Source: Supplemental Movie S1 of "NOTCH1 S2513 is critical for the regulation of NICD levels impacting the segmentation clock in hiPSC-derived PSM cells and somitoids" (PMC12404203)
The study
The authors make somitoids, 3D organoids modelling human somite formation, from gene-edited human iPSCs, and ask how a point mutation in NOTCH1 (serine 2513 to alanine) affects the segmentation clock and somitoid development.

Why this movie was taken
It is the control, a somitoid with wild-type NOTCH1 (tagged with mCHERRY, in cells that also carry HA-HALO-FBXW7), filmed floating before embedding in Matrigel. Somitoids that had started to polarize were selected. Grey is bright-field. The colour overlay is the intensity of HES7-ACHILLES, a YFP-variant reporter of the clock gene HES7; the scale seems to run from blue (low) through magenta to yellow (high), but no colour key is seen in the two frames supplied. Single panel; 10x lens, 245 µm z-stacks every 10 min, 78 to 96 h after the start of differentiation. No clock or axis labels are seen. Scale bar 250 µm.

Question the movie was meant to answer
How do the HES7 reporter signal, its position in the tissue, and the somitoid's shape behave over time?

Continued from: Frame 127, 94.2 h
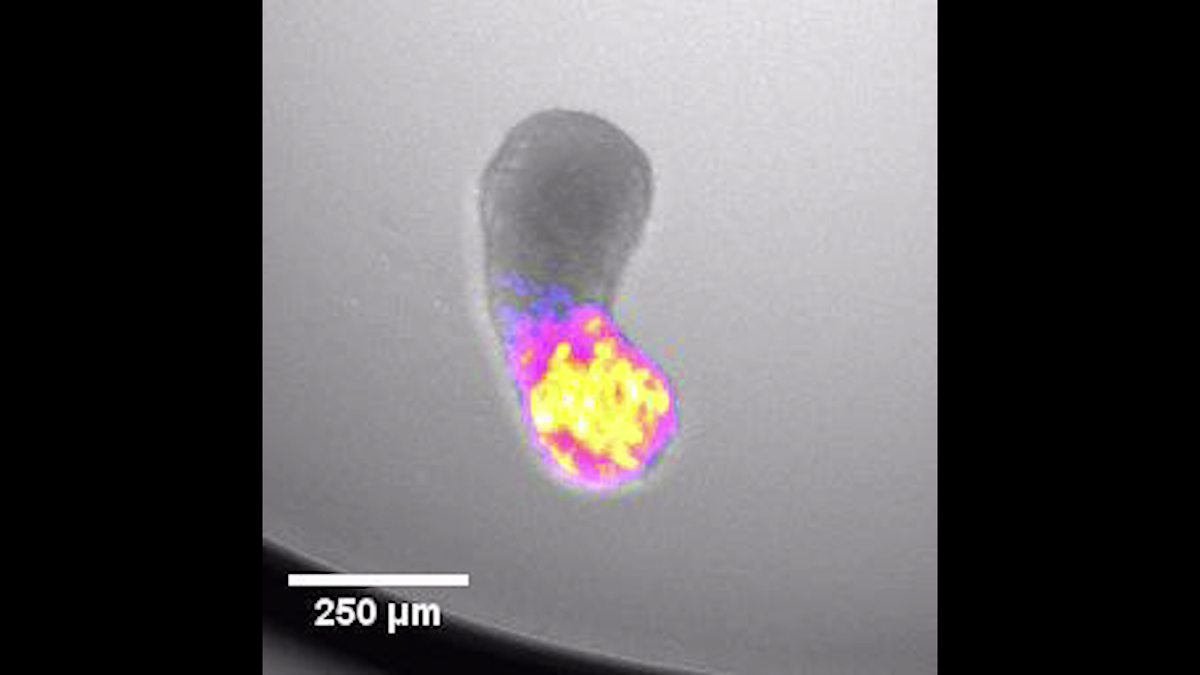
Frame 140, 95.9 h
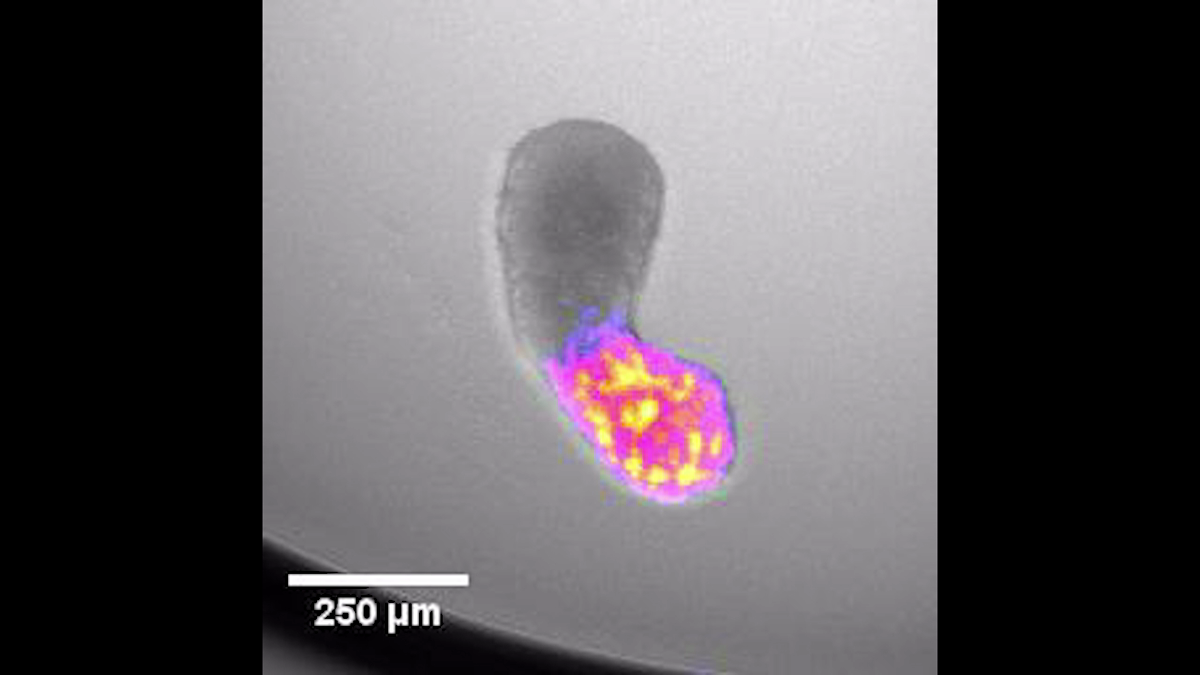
The posterior cells pass a fourth HES7 peak and start falling together, the confirmation the last note wanted. HES7-ACHILLES is most continuous at about 94.2 to 94.5 h, then breaks into bright clusters among dimmer neighbours by 95.9 h, so this fall is unfinished. Peaks near 79.8, 85.0, 89.6 and 94.2 h give a mean period of about 4.8 h. This peak is nearly as high as the third, so the earlier weakening has slowed. HES7 self-repression and turnover probably drive the decline, with FBXW7-dependent loss of Notch activity perhaps contributing; neither is seen directly.

Gaps open first in the middle and toward the waisted flank, while the opposite flank holds signal to about 95.6 h, again supporting a phase offset across the tissue. Cells close to the waist peak last, near 95 h, about an hour after the middle, as in the earlier headward waves. A few bright clusters appear near the tip from 94.7 h, but the tip as a whole stays as low as before and no longer outshines the middle.

On the opposite flank, the weak headward fringe clears and the HES7-negative territory extends by about 20 µm, while the HES7 domain keeps its length, as expected if cells there leave the clock. The bend at the waist sharpens, though tilting may contribute; no somite boundaries are visible.

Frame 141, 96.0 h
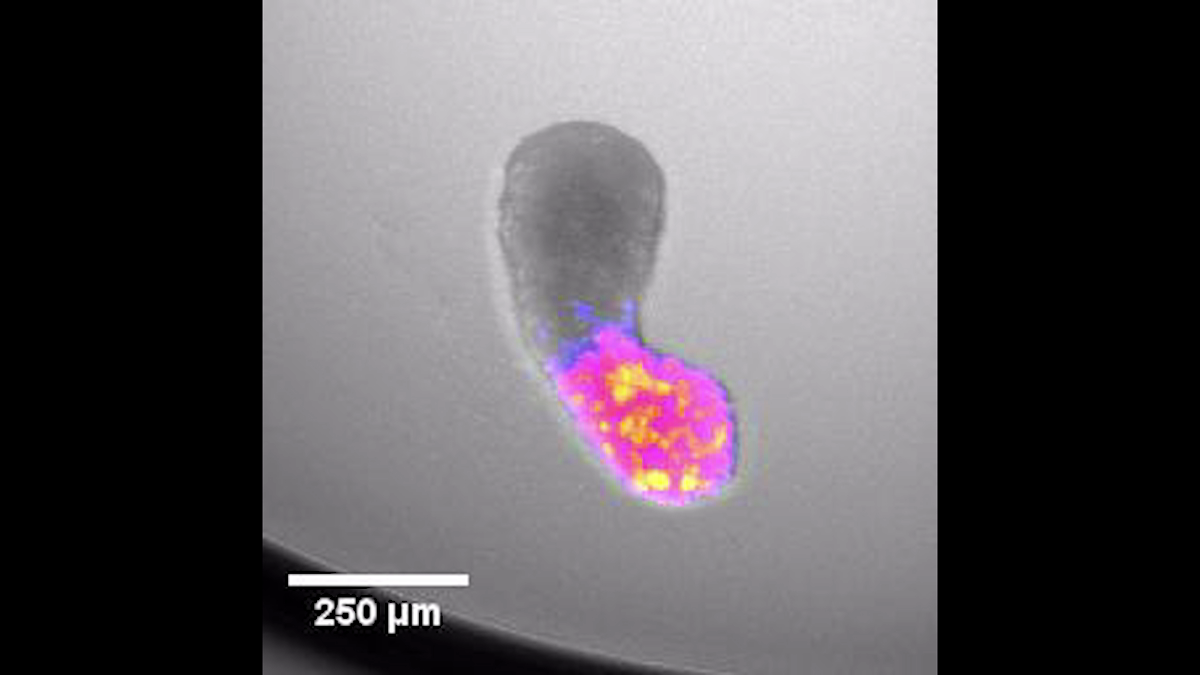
The posterior cells continue their fourth HES7 fall, probably because self-repression still holds synthesis below the loss of unstable HES7. In these ten minutes the HES7-ACHILLES clusters shrink and dim through the middle of the domain and along both flanks, while two clusters near the tip stay close to the top of the display. Loss on the opposite flank now follows that on the waisted flank, which fits the phase offset, although one step is little more than frame-to-frame flicker. Those two clusters may be slow or late cells; the tip around them is now no brighter than the middle, unlike in the first two falls.

Troughs near 82.5, 87.3 and 92.0 h predict the next close to 96.7 h, so the movie probably ends before this trough and cannot show a fifth rise.

The HES7 border and tissue shape do not measurably change; weak specks at the waist are no larger than earlier flicker. This wild-type somitoid therefore ends with a cycling posterior, a nearly HES7-negative anterior and no visible somite boundaries.

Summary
Presomitic cells in this wild-type somitoid repeatedly make HES7, which probably represses its own gene until unstable protein decays and synthesis restarts. Notch, and posterior WNT and FGF, are known to support this clock but are not seen here. At 78.0 h HES7-ACHILLES already formed a gradient, high at the presumed posterior and weak anteriorly. Posterior cells then pulsed together four times, peaking near 79.8, 85.0, 89.6 and 94.2 h with troughs near 82.3, 87.5 and 91.9 h, a period of about 4.8 h. Those times assume the movie spans the full 18 h; it holds 98 distinct images, and if these are exactly ten minutes apart the period is nearer 4.3 h. Each pulse swept headward, reaching cells near the waist up to an hour or so after those nearer the tip. Synchrony was loose: neighbours differed, one flank tended to lead, and the tip followed the rhythm poorly. The anterior cells lost signal mostly between 80 and 84 h and did not rejoin later pulses, probably having left the clock. From about 81.7 h a waist formed, and the tissue lengthened from about 355 to 590 µm along its bent axis. By 96.0 h the fourth fall was unfinished and no somite boundaries were visible. That is expected before embedding: human somitoids kept without Matrigel become hourglass-shaped and still make somite-fate cells, but do not form epithelial somites (PMC9050736).

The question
HES7 oscillates through four pulses, becomes confined to the posterior, and persists there while the somitoid turns from an ovoid into a waisted, bent, elongated body. The movie answers clearly for repetition and posterior restriction: 78.0 and 84.2 h show the anterior emptying, 88.7 h a third rise, 94.2 h a fourth high state and 96.0 h its fall. It also shows the wave running from posterior to anterior, as reported in other human somitoids (PMC9050736). It answers only partly for amplitude: the area of cells at high signal shrinks from the first peak to the third and then nearly levels off, but bright cells reach the display limit and bleaching is not controlled. True shape and growth are uncertain because the floating tissue can tilt. It cannot show what the NOTCH1 mutation changes; that needs the mutant movie.

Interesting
1. The waisted flank led the second to fourth pulses by roughly 0.4 to 0.8 h, in both rise and fall, but not the first fall. This could reflect uneven Notch coupling or WNT/FGF exposure across the tissue. Confidence is moderate, because rotation could mimic it. Single-cell phase tracking in immobilized somitoids, with local coupling perturbed, would test it.

2. Tip cells stayed bright while the middle cleared in the first two falls, but their signal sank to about half by 94 h and they did not join the fourth rise. They may start with higher HES7 or slower turnover and then lose it, perhaps as the most posterior cells change state; bleaching or tilting could add to the decline. I am fairly confident about the pattern but not the cause. Unsaturated single-cell traces, HES7 decay measurements at each position, and TBXT and SOX2 staining of the tip would separate these.

3. After about 84 h the HES7 domain kept a similar length, roughly 220 to 270 µm, while the HES7-negative anterior lengthened from about 170 to 320 µm. Clock exit and posterior replacement may balance, although rearrangement could also contribute. Confidence is low to moderate. Photoconverted lineage labels, proliferation imaging, and TBX6 and MESP2 staining would test this.

